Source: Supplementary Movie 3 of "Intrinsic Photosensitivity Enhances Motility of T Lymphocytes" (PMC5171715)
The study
The authors expose cultured human and mouse T cells to measured doses of visible and UV light, and test whether light affects their intracellular calcium, kinase signalling, shape and movement.

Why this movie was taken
It is part of the basic description of single cells filmed around exposure to blue light. The cells are Jurkat cells, a human T-cell line, loosely attached to a glass coverslip at 37 ºC. The blue light is a 488 nm laser at 2.7 mW per square cm. The view is a single panel of greyscale transmitted-light images with no fluorescence colour shown; the methods say such images on the laser microscope were taken at 561 nm. The printed label reads "Control" at the start and "Post Blue light" at the end; the same field is shown under both. Playback is 20x real speed. No clock or scale bar is seen in the first and last frames, and the frame interval and the exact duration of the light exposure are not stated for this movie.

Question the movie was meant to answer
Does the shape or behaviour of the cells differ between the control period and the period after blue light, and if so, how?

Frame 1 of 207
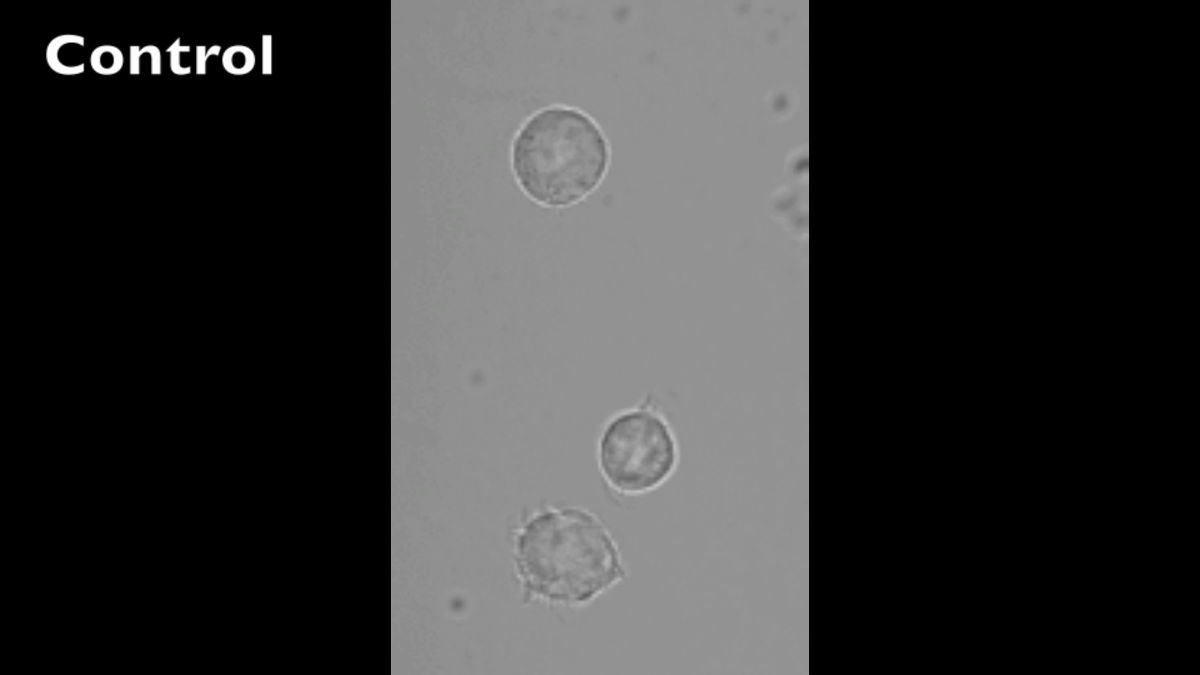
These Jurkat cells are unstimulated, normally suspended human T cells, here held only loosely on glass. They are not true resting lymphocytes: the line comes from a T-cell leukaemia and lacks PTEN and SHIP1, so its PI3K signalling is constitutively raised (PMC5941560), which may by itself favour membrane protrusion. Cell shape reflects a balance: myosin contracts the actin cortex and, with turgor, rounds the cell, while Arp2/3- and formin-driven actin polymerisation pushes out microvilli, filopodia and ruffles. In T cells generally, receptor signalling through Lck and PLCγ1 releases stored calcium and opens Orai channels, and these signals remodel the cortex and adhesion. The experiment asks whether 488 nm light can engage such machinery without antigen. Unlabelled transmitted light shows only the outcome, shape and movement, not calcium or kinase activity.

Before exposure, the three whole cells already differ. The isolated cell is nearly spherical with a smooth margin, so cortical tension probably dominates and it adheres little. The smaller of the two neighbours is also round but carries a fine tuft at one pole, perhaps a local actin protrusion or a retraction remnant. The third bristles with short spikes and has an angular corner, suggesting active protrusion or anchorage to the glass. None has the elongated front-and-uropod shape of a crawling T cell. Because protrusions exist already, each cell must serve as its own baseline; one frame cannot show whether any is moving.

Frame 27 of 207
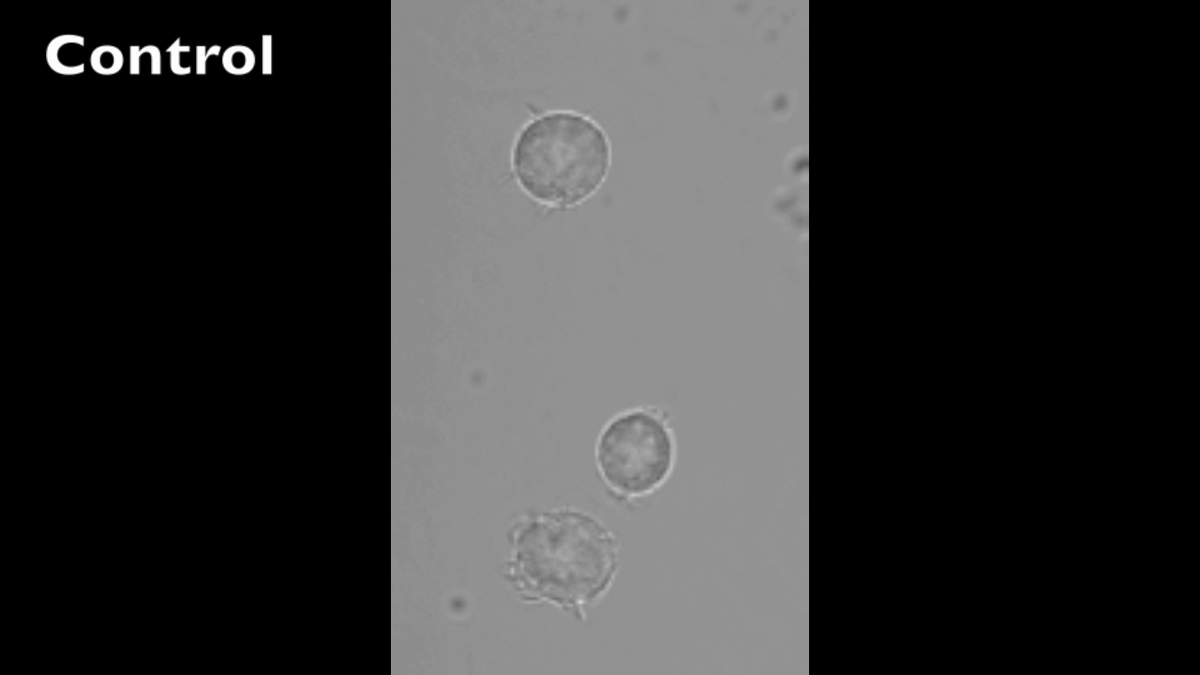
All three cells are remodelling their surfaces without crawling, and this is still the control period, so protrusive activity needs no blue light. The bristly cell is busiest: its angular corner rounds off early, a spike appears on its underside and then shifts about 25 degrees along the margin, and folds thicken on the side away from its neighbour. Probably local actin polymerisation builds these structures while depolymerisation and cortical tension withdraw others. The cell's interior turns the same way by only about 8 degrees, so rolling in the plane of view can account for part of the spike's shift but not all of it. The corner's loss without displacement of the body argues against a firm anchor there.

The smaller cell's tuft shortens and drifts some 25 to 30 degrees around the margin while its interior stays put and a second small protrusion emerges near the opposite pole. That favours live membrane over a static remnant or a turning cell. Late in the interval the smooth, isolated cell also extends fine spikes, so a smooth margin is not a fixed state. Any effect of blue light must therefore exceed this drifting baseline, recorded with 561 nm imaging light already on the cells.

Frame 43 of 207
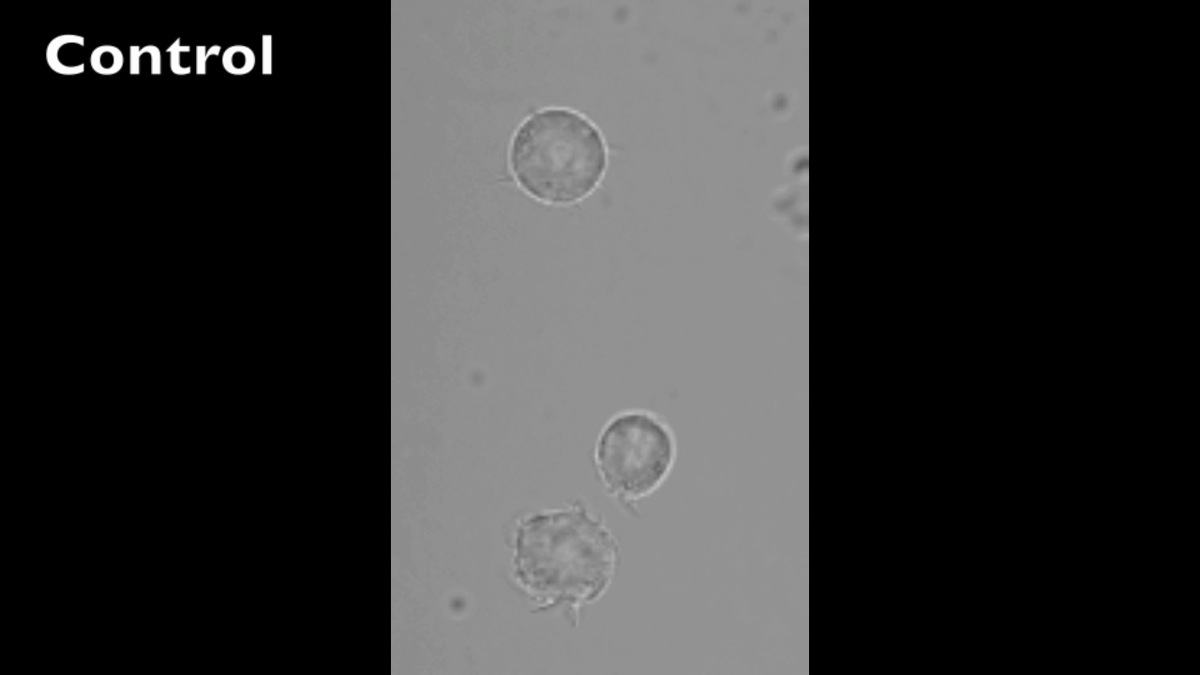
The cells keep redistributing their protrusions while staying in place, still without blue light. In the smaller cell the tuft withdraws until that pole is almost smooth, while the small protrusion at the opposite pole lengthens into a finger-like process beside its neighbour. The tuft fades where it stands rather than travelling around the margin, so actin is probably disassembling at one site and assembling at another, although rolling could also carry structures out of focus. The process does not visibly touch the neighbour, so nothing here shows contact-driven signalling.

The bristly cell draws in much of the folded membrane on its outer flank, while its underside spike persists and is joined by a slanting process. A small tuft also rises on the margin near its neighbour. The spike's persistence suggests a steadier actin bundle or local adhesion, in contrast to the shorter-lived folds. The isolated cell loses some fine spikes, folds one down against its margin, keeps another throughout and grows a new one on the opposite side. It stays round, so its cortical tension still dominates.

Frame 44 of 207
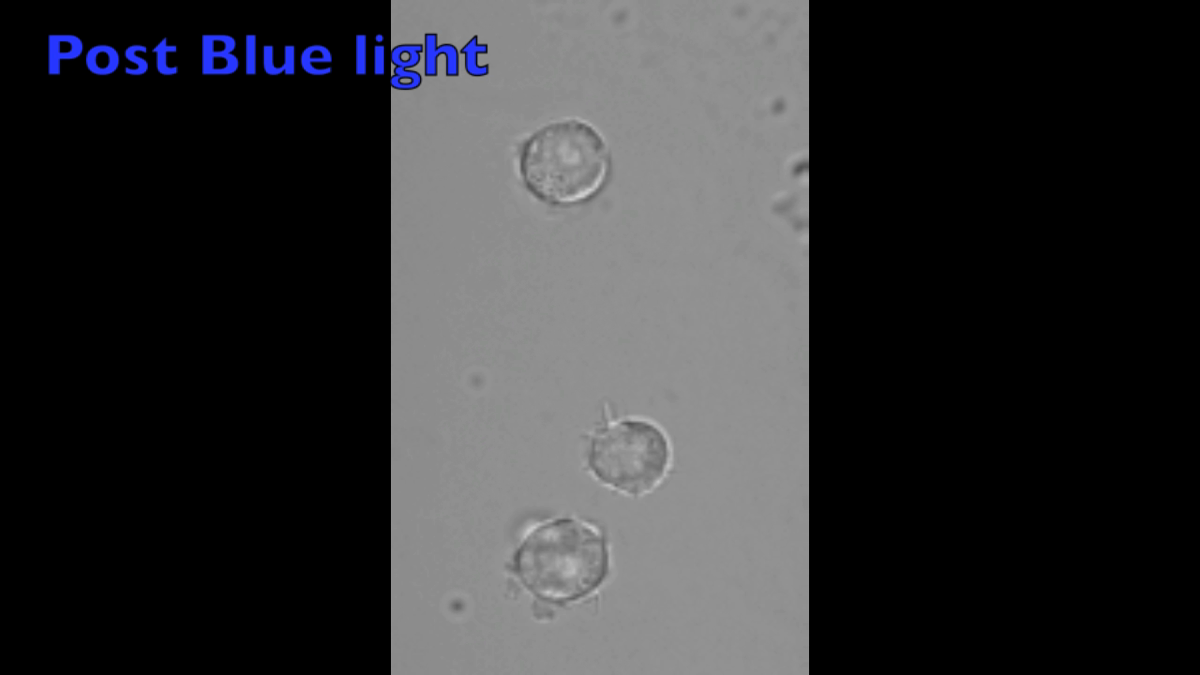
The cells have been exposed to blue light between these two frames, and each comes back with a reorganised surface. The gap is of unstated length, so the abrupt change gives no rate. The smaller cell has lost the finger-like process beside its neighbour and now bears spikes at the far pole, including one long, straight one, probably an actin bundle. The formerly bristly cell has lost most of its short spikes; its outline is smoother and slightly angular, with a broad bulge on its upper outer flank and a lobed fold beneath. The isolated cell has an outline about a tenth smaller in area and carries a small fold on one side. After allowing for a jog of the whole field, each cell has moved by roughly 5 to 8 per cent of its diameter, and not all in the same direction, so these small shifts belong to the cells.

Light-triggered signalling to actin and myosin could do this, but so could continued baseline turnover or rolling during the gap. Background particles also return sharper, so the focal plane itself has changed. The isolated cell's apparent shrinkage is therefore weak evidence for contraction, and part of the bristly cell's smoothing may be optical. Whether activity now exceeds baseline needs the following frames.

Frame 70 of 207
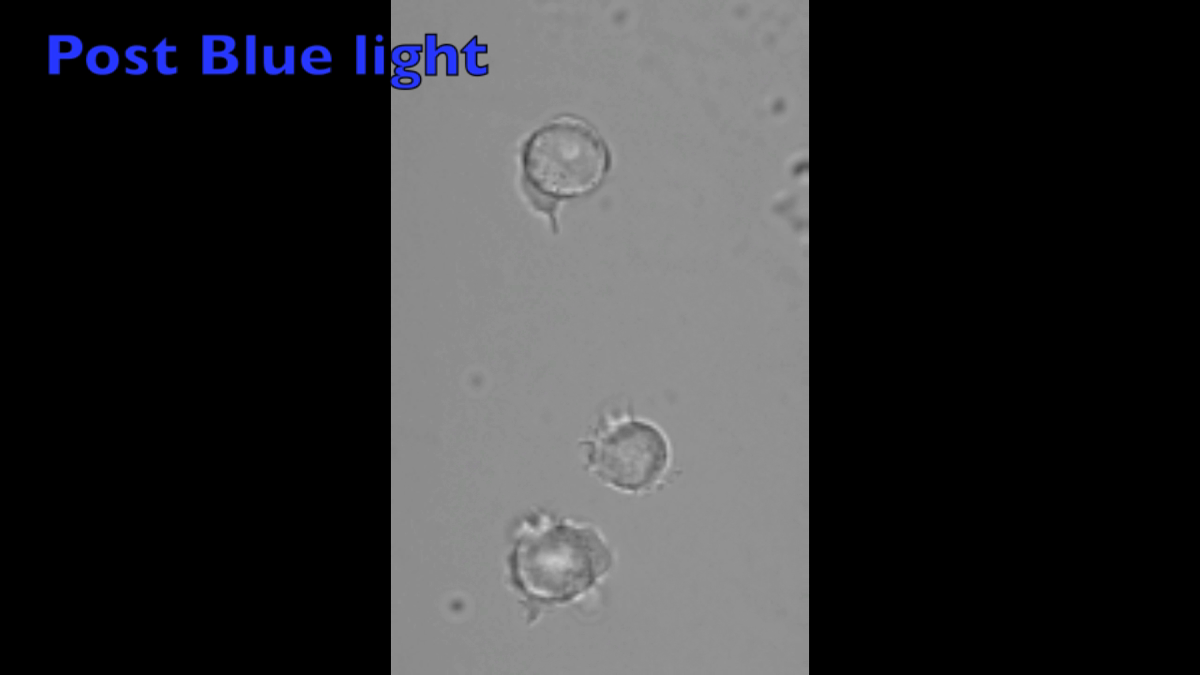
The isolated cell now breaks clearly from its baseline, pushing out a sheet of membrane that tapers to a pointed tip. The sheet starts as a small bulge on the side facing the other two cells and lengthens steadily, while a thin rim forms at the opposite pole. The tip advances while the body barely moves, which favours active extension over a tail stretched behind a departing cell. Background particles keep the same sharpness, so this growth is not a focus effect. Branched, Arp2/3-driven actin probably spreads the sheet, with bundled filaments at its tip.

The formerly bristly cell also spreads a broad, flat lobe from its angular side, while its upper bulge breaks into ruffles and its underside lobe narrows to a point. Between lobe and point a pale, smooth bulge begins to rise, perhaps a bleb above the focal plane. The smaller cell stays round and replaces its long spike with several shorter ones.

Two of three cells thus shift from spikes and folds toward sheets. T-cell receptor stimulation also drives sheets, through Rac and Cdc42 acting on WAVE2, WASp and Arp2/3 (PMC4956410), though on antibody-coated glass the cells spread all round rather than on one side. The gradual onset suits signalling to actin, but with no unexposed parallel cells, light remains a probable cause only.

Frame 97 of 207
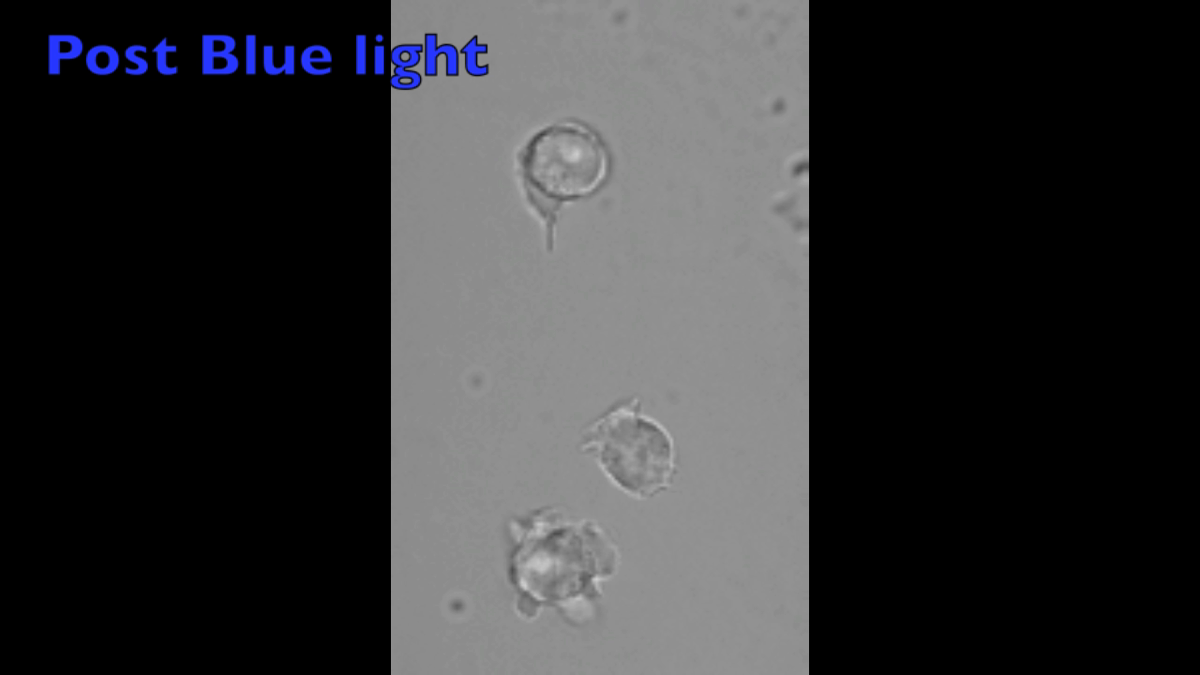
The smaller cell now joins the other two in reorganising. It breaks its round symmetry, and its separate spikes merge into a membrane web at one end. The body lengthens into an oval along the same axis, while spikes at the opposite end shorten. Branched actin probably fills the gaps between existing filopodial bundles, and the oval body suggests unequal cortical tension or spreading. The cell stays in place, so this is polarisation without crawling.

The isolated cell draws its pointed tip into a thin, straight process that lengthens early and then nearly stalls, reaching about 40 per cent of a cell diameter beyond the body. Its stationary body again argues against a trailing tail.

The neighbour keeps its flat lobe, now with an uneven, notched edge, and spreads its ruffles. Its underside point rounds into a knob while the pale, smooth bulge beside it swells. These could be blebs driven by cortical contraction, or lobes lying above the focal plane.

The isolated and smaller cells now change outline roughly one and a half times as much as over an equal stretch of control. The neighbour, which was already busy before exposure, barely exceeds its own baseline in amount and differs mainly in kind, making lobes and bulges instead of spikes. This strengthens but does not prove a light effect.

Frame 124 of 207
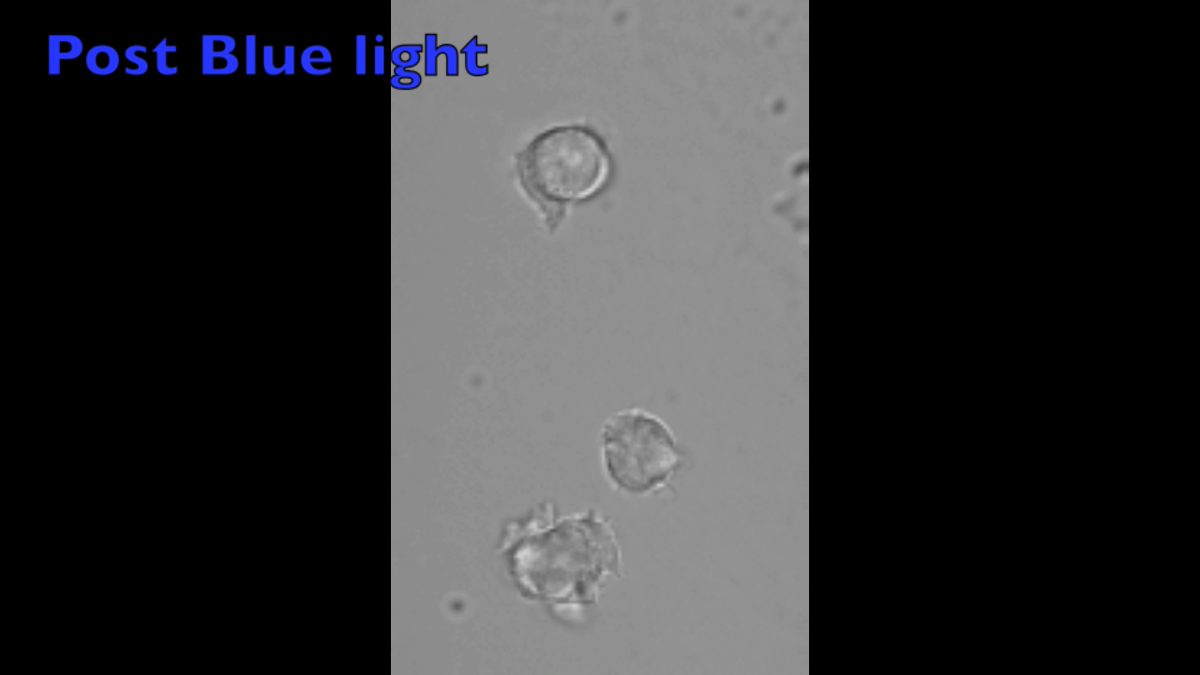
The two round-bodied cells withdraw the extensions they had just built, while the third keeps spreading, so the response is continuing turnover rather than a one-way change in shape. In the smaller cell the membrane web shrinks into the margin and the oval body rounds up. As this finishes, a blunt point rises on the opposite side and a fine spike appears near it. Its polarity was therefore short-lived; probably actin assembly fades at one site and starts at another. The interior hardly turns meanwhile, so rolling in the plane of view did not carry the web across.

The isolated cell steadily shortens its thin process into a stubby tip but keeps the sheet along its flank. Its bundled filaments are probably being disassembled or drawn inward while the sheet's actin is maintained.

The neighbour widens slightly, draws its lobe into a pointed corner and raises sharper ruffles. Its underside knob disappears into the outline and the pale bulge shrinks, as retracting blebs would. Background particles stay equally sharp, so refocusing does not explain the loss, though the bulge could still have moved out of the focal plane. Still, no cell crawls.

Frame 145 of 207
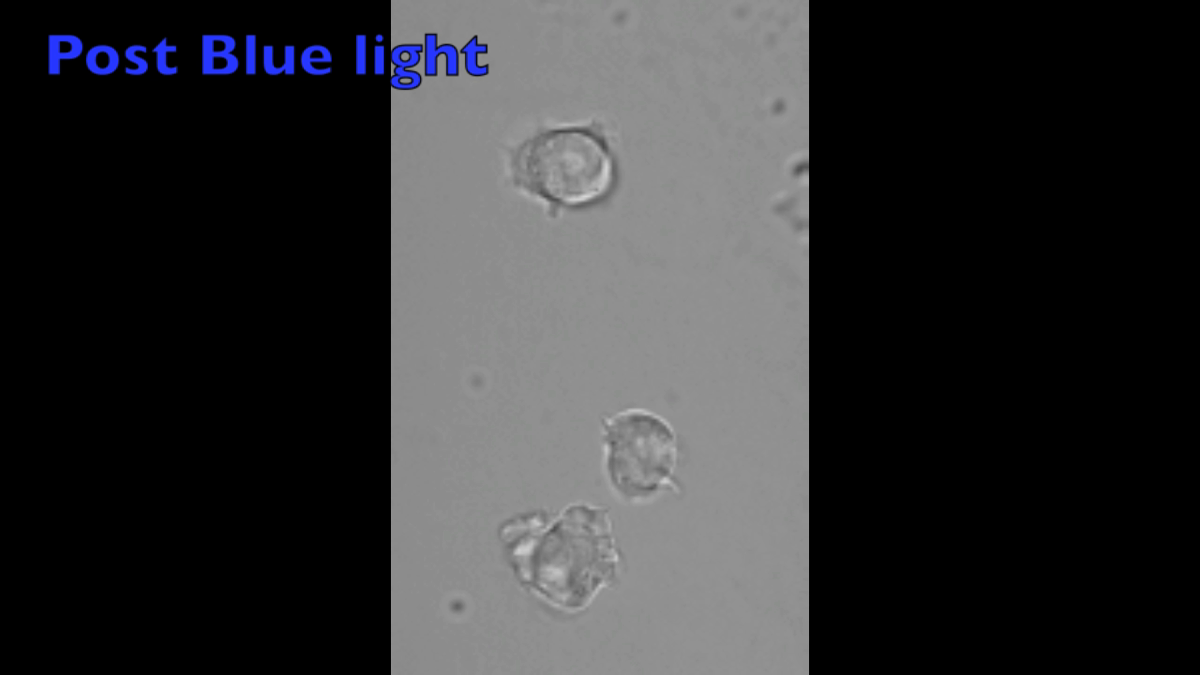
The cells are moving their protrusive sites around the margin rather than settling into a stable polarity. In the isolated cell the tip that once grew toward the other two keeps shortening to a nub, while the flank sheet broadens into a fringed lamella, small spikes rise on the opposite shoulder and the outline turns oval. Losing one site as another grows would fit competition for a shared pool of actin or its activators, or inhibition through membrane tension as shown in neutrophils (PMC4900667), though this movie cannot test either.

The smaller cell flattens its blunt point while the nearby spike lengthens early and then holds, probably as a stabilised filament bundle; a second spike appears late at the far side.

The neighbour's pale underside bulge gradually merges into a smooth, rounded margin, as if cytoplasm and cortex filled a bleb; the focus of the field is steady, so only the bulge's own height could mislead here. Its notched lobe contracts to a serrated edge, its ruffles consolidate into smoother folds, and a dome rises toward the smaller cell without visible contact.

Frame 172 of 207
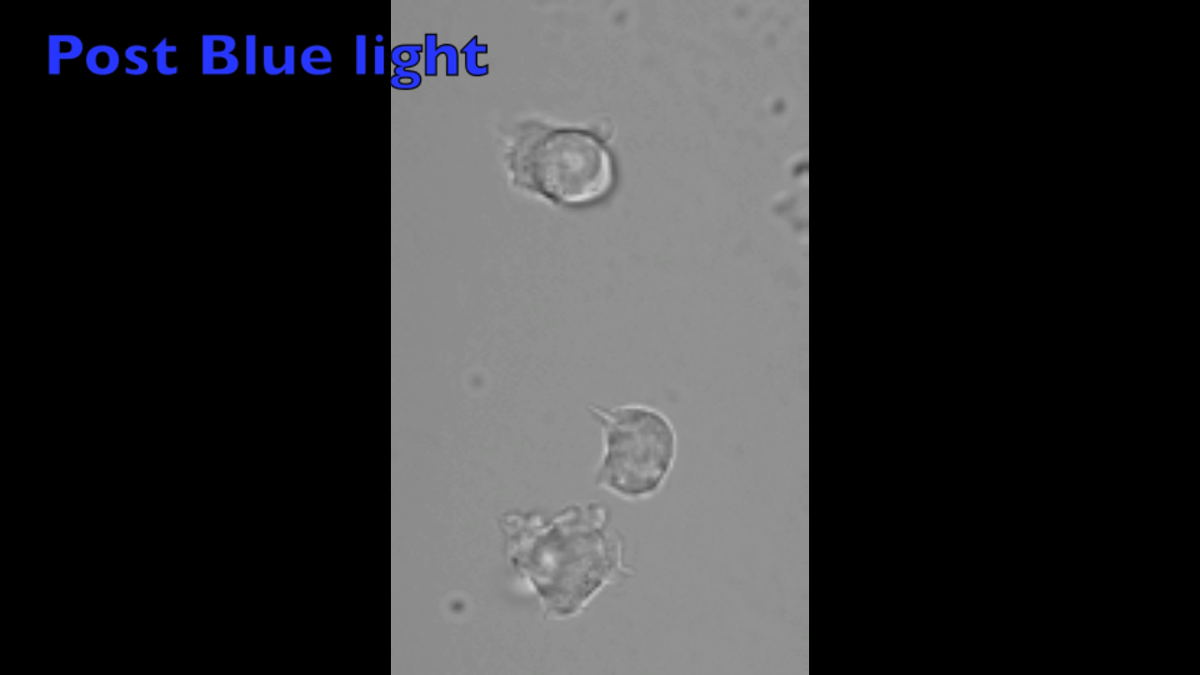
The smaller cell polarises again, this time concentrating its protrusions on one face. Its older spike shortens and disappears into the margin, so my earlier suggestion that this was a stabilised bundle now looks wrong. The newer spike on the opposite side lengthens early and then holds. A second point emerges later on the same face, and the membrane between the two bows inward, making the cell half-moon shaped. Probably contractile cortex is pulling inward between two actin-supported or adherent points, although adhesion is not visible here. The interior does not turn, so the new face is built in place.

The isolated cell finishes withdrawing its old tip while its lamella spreads along the flank, reaching farthest at the corner directed away from the other two cells. Its opposite shoulder spike becomes a small rounded knob, perhaps a bleb.

The neighbour splits its dome into separate knobs, and its serrated edge gives way to a thin, kinked process that persists. A second pale bulge emerges on its outer flank, well away from where the first one merged into the margin, so it is a new structure rather than the old one returning. All three remain in place, so this vigorous remodelling is still not migration.

